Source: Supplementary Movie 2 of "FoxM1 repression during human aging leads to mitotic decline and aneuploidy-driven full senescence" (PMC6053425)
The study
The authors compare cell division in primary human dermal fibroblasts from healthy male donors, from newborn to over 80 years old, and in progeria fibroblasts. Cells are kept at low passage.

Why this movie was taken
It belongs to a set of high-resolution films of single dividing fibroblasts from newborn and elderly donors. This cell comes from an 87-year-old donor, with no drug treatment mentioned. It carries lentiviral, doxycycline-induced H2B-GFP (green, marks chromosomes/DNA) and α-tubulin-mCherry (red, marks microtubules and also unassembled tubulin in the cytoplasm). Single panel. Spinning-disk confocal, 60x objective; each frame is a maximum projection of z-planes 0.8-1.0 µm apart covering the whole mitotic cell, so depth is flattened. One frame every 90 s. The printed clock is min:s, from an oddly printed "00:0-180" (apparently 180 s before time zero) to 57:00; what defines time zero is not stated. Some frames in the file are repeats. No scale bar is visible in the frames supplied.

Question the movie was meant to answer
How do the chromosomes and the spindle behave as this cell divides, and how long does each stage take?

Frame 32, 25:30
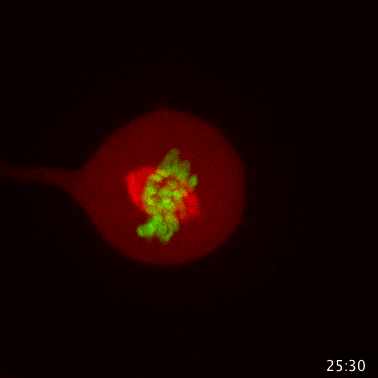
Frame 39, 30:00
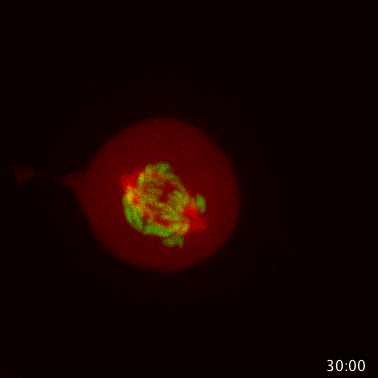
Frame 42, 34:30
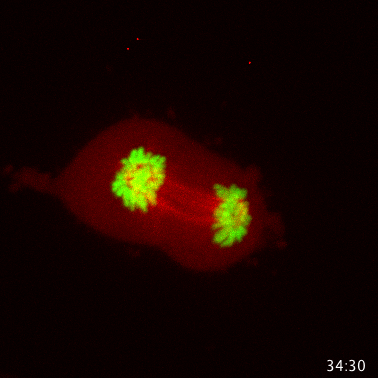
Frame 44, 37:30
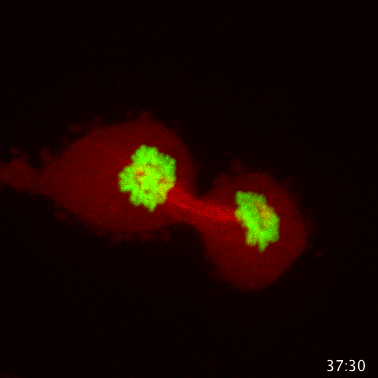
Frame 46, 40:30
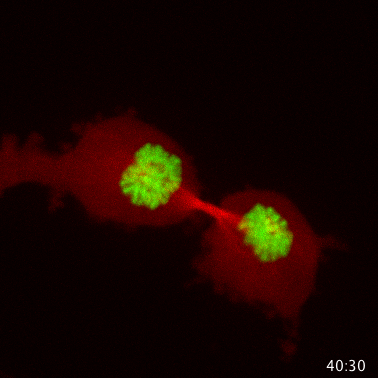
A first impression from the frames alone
Anaphase follows within 90-180 s of a chromosome still standing off the plate. Seen: at 27:00 a whole chromosome is clear of the plate. At 28:30, marked as anaphase onset, it lies against an uneven plate, and at 30:00 the sisters have separated. Known: the checkpoint responds to kinetochore attachment rather than position, and silencing plus cyclin B/securin destruction normally takes several minutes or more. Inference: this chromosome was probably already attached at both kinetochores, or wrongly attached in a way the checkpoint accepts, when it was still off the plate; a weakened checkpoint is also possible. The movie thus separates visible alignment from checkpoint satisfaction: the last chromosome to align need not have set the length of mitosis.

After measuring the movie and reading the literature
Chromosome off the plate just before splitting
In one dividing skin cell from an 87-year-old, a chromosome appeared in flattened images to stand clear of the lined-up chromosomes about one and a half to two minutes before they split apart; whether the cell's attachment check had already been satisfied could not be tested.

The sighting is real, in 1 of 4 testable cells; its meaning cannot be tested here. The film has no centromere, Mad2, cyclin B or securin marker and no z-stack, so attachment and checkpoint state are inference.

Seen: at 27:00 a rod-like chromosome is a separate object at every threshold, with near-black between it and the plate. Its centre is 0.58 of a half-spindle off the mid-line; the two chromosomes that the authors marked measure 0.66 and 0.81. At 28:30 it touches an uneven plate, and at 30:00 sisters are apart. These are consecutive time points. Sister spacing puts the split near 28:30-29:00, about 90-120 s after the off-plate frame (inference).

Measurements against a dramatic reading: a piece lies at almost the same image position at 25:30, touching the plate, so the gap opened with little movement of the rod. The overall spread of DNA, 7, 10 and 5% beyond half a half-spindle, is no greater than in elderly Movie 5 (9-12%), which has nothing detached at the end. Newborn Movie 1 (4, 3, 2%) and elderly Movie 3 (2.4, 0.8, 2.5% in usable frames) are tight. Looseness therefore does not simply follow age.

Projection: one daughter turns face-on at 33:00, so tilt is possible. A disc tilted enough to contain the rod should look wider than this plate. Tilt probably explains part of the offset, but arms lying off a centromere nearer the equator remain possible, about 35% with tilt.

Best reading, about 55%: a modestly off-plate chromosome, already attached well enough to satisfy the checkpoint. Anaphase is clean and masses near equal, though one chromosome's imbalance would be missed. A weak checkpoint is unlikely, as elderly cells arrest normally in spindle drugs according to the text. That visible alignment and checkpoint satisfaction can part is already known, and breast cancer cells show a stronger form. What remains new is one instance in an unperturbed elderly cell.

For the source paper: it says aged cells never entered anaphase with unaligned chromosomes, and a referee regarded the misalignments as early. Fig. 2b goes from 25:30 to 30:00, leaving out the off-plate frame. The film does not contradict the claim, since the chromosome touches the plate at 28:30; the margin is one 90-s time point. Supplementary figures were searched by text but not viewed. A short metaphase is ordinary in these cells: the newborn plate tightens only a few minutes before it splits.

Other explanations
1. Only arms, or projection of a tilted plate (about 35%). For: maximum projection; rod already at the same image position at 25:30 in contact with the plate; left daughter turns face-on by 33:00 (aspect 0.82). Against: a flat disc would need about 41 degrees of tilt and would then reach about +/-30 px along the axis, whereas the plate reaches about +22/-16; about 29 degrees, the most the data allow, leaves about 6 px (about 0.7 um on my rough scale); sister plates at 31:30 are near edge-on (0.42, 0.45). The disc model is my inference and ignores plate thickness and bending. 
2. Syntelic or merotelic attachment accepted by the checkpoint (about 6%). For: documented in other cells; small piece near the right pole at 30:00. Against: no laggard, near equal masses, but a one-chromosome imbalance (about 2%) could not be measured here. 
3. Weak checkpoint (about 3%). For: checkpoint genes are lowered in elderly cells. Against: normal arrest in STLC/taxol; chromosome was in contact before the split. 
4. Splice, repeat or display artefact (about 1%): repeats identified, time points consecutive.

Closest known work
Nearest opened: PMC10035514 (breast cancer cells): misaligned chromosomes, some aligning before anaphase, others still misaligned at anaphase onset and mostly merging in anaphase A. Same: visible misalignment close to or through anaphase; differs: cancer cells, and a stronger form. PMC4686852 (opened): stable attachment without biorientation satisfies the checkpoint in engineered HEC1-9A human cells; same principle, no aged cells. PMC10082326 (opened, review): attachment errors and misaligned chromosomes that satisfy the checkpoint, cites Gomes 2022 (not opened). PMC6053425 (opened): same cell, congression delay, not this frame. PMC4686653 and PMC4169584: search abstracts only. Left as new: only a single instance in an unperturbed elderly primary fibroblast; no new principle. The search covered open PMC titles and abstracts only.

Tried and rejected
Spindle-axis fit failed in some control frames (Movie 3 at 22:30; Movie 5 at 22:30, 27:00, 28:30, 31:30); normalised values there were discarded. Movie 5 has usable values at 30:00 and 33:00. The 8.8% green share of the rod was rejected as a DNA measure because projection undercounts the thick plate. Movies 4 and 7 rejected as controls. My first wording, a 'last excursion', was cut back because the rod hardly moved in the image between 25:30 and 27:00. Age as the cause was rejected: only one newborn cell, and elderly Movie 3 is tight. A short alignment-to-anaphase time as abnormal was weakened by the newborn cell, whose plate tightens by about 16:30-18:00 and splits by 21:00.

